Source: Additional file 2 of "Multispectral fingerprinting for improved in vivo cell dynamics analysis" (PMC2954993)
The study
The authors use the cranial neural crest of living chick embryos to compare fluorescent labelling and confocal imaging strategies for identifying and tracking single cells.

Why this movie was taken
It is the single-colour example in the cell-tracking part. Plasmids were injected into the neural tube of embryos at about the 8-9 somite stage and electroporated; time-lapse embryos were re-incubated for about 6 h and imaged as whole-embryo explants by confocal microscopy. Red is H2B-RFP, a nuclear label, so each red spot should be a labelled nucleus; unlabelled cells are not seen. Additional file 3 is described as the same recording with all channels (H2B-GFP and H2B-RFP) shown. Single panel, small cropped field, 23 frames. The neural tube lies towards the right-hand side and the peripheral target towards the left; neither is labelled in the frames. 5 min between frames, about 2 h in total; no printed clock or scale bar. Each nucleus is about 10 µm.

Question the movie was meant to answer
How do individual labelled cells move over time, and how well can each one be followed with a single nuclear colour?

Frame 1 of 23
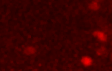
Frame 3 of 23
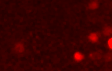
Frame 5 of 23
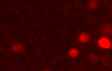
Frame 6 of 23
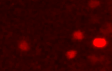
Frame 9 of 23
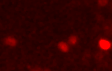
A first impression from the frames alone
Two different nuclei take the same hooked shape at nearly the same distance along the route. The formerly bent nucleus in frame 1 and the very bright follower in frame 8 are both long hooks. They share a similar slant and curvature and lie at almost the same outward position, perhaps one nuclear diameter apart sideways. The first rounded and moved on outward; the second rounded near its rear end and fell back. Inference: both may have met one unlabelled obstacle or narrow gap (a vessel, a large cell or a dense matrix strand) that sorts cells into those that pass and those that retreat. The notes treat the two deformations as separate events. With only two cases, coincidence is quite possible.

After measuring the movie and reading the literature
Two bent nuclei nearby; shared obstacle not shown
Two migrating chick neural crest nuclei each looked bent in a single frame, 35 minutes apart and about seven micrometres from each other in the image; one is a clear hook and one a mild curve, and nothing in the recording shows that both met the same obstacle.

What cannot be tested comes first. A shared obstacle needs a label for it, depth, a fixed landmark and many cells. This recording has none of these, only two bent nuclei in one embryo, each bent in one frame.

The first reader saw two nuclei take the same hooked shape at the same distance from the neural tube and inferred an obstacle that sorts cells. The shapes are partly there. In frame 8 the bright nucleus is 17 by 7 pixels (roughly micrometres) and clearly curved, between two unbent frames, with area and signal roughly unchanged. Smearing or splicing its neighbouring frames does not give that shape. The frame 1 nucleus is only 12 by 7 pixels. Its curve is stable in red, and blurred light from a neighbour did not reproduce it in 600 simulations, but the green channel hardly shows it. Green bend is also low in frame 8 (0.19), so green is a poor judge of curvature. They are the two most bent of 81 isolated outlines.

Raw positions agree within 1 pixel outward but differ by 7 sideways, and the footprints overlap by 14%. Other nuclei moved in different directions, so the corrected separation could be 7 to 19 pixels. Only 3 of 30 frame pairings of the two tracks are this close, and the best outward match is the hook pair itself. That favours a common site somewhat, but the pair was chosen after seeing it. Against it, the bright nucleus stood there unbent in frames 6 and 7, and the outlines match each other no better than ordinary ones.

The cells also moved oppositely. The first went outward in the next frame. In the second, the outer tip held, the rear edge moved back, and the tip then withdrew. So in one nucleus the bend accompanies a retreat. This is not a rule: another nucleus stepped back twice without bending. Cause is untested; a neighbour, vessel, matrix strand or spontaneous reversal all remain possible.

The companion movie is the same recording and the third is packed neural tube, so there are no independent repeats. The source paper, in the passages and Figures 1-5 examined, reports crossings, not bending.

Zebrafish trunk crest nuclei deform under somites while cranial ones stay round, and quail endothelial nuclei deform between crest cells. What remains is one clear bend in one chick cranial nucleus, a further case of a known kind. Repeated imaging in depth, with vessel and membrane labels and many cells, would decide whether bends recur at fixed sites.

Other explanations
1. Shared fixed obstacle that sorts cells, about 0.10. For: same raw outward coordinate, same slant and bend sign, the pairing count above. Against: 2 cells, 14% footprint overlap, drift unresolved, nucleus unbent there in 2 earlier frames, opposite movements, no special shape match, green bend weak in both. Not testable: no obstacle label.
2. Frame 1 curve is a straight nucleus plus out-of-focus light, about 0.15, lowered from my first estimate of 0.35 (may coexist with the best explanation). For: haze 33 against 22 grey levels on opposite sides, green not hooked. Against: 0 of 600 simulations. The simulation used round haze only, and green is noisy and compressed in paired rows, so a sharper neighbour is not excluded.
3. Two overlapping nuclei in frame 8, about 0.05. Against: one object before and after, conserved signal, uniform colour. No z-stack.
4. Motion smear or row splice in frame 8, about 0.04. For: live imaging with wide pinhole and few z sections. Against: narrower arms (6.5 px against 8.1 and 9.3) and 14 synthetic images that fail.
5. Division, about 0.02. Against: one nucleus of similar area follows.

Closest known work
Nearest: PMC13661264 (opened, passages). Zebrafish neural crest nuclei deform and recover repeatedly; somite tissue causes it in the trunk. Same: transient neural crest nuclear deformation in a living embryo. Differs: strong in trunk cells, while cranial nuclei keep a circular shape; fish; many cells with tissue outlines. Left as new here: one clear bend in one chick cranial nucleus.
PMC5159958 (opened, passages): quail head; endothelial nuclei deform to squeeze between crest cells, and some collisions reverse endothelial cells. Same: avian head, shared paths, deformation and reversal. Differs: the deforming and reversing cells reported are endothelial, not crest.
PMC9376816 (abstract only): nuclei bypass thin obstacles by local indentation without impeding their trajectory. Differs: engineered slender obstacles outside an embryo, no sorting.
PMC4796365 and PMC11894099, abstracts only: immune cell nuclei and confinement; other cell types.
Six searches returned no paper on two chick crest nuclei bending at one fixed site; that is a limited search.

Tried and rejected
Whole-frame registration for drift: shifts differ between channels and follow moving nuclei. Drift from other nuclei: no common motion. S4 as control: top bend scores are mostly large or low-solidity merged outlines. Pooled chance over all outlines (1.9% within 7.2 px, 0.8% within 1 px outward) mixes distant cells; it would favour non-chance more than the two-track count of 3 of 30, which I use. Colour along hook 1 (green/red 0.33-0.65) too noisy to decide. Blurred neighbour as the cause of hook 1: simulated, 0 of 600. Smear and splice as the cause of hook 2: simulated, rejected. Backward movement as a general cause of bending: the left nucleus steps back twice without bending.

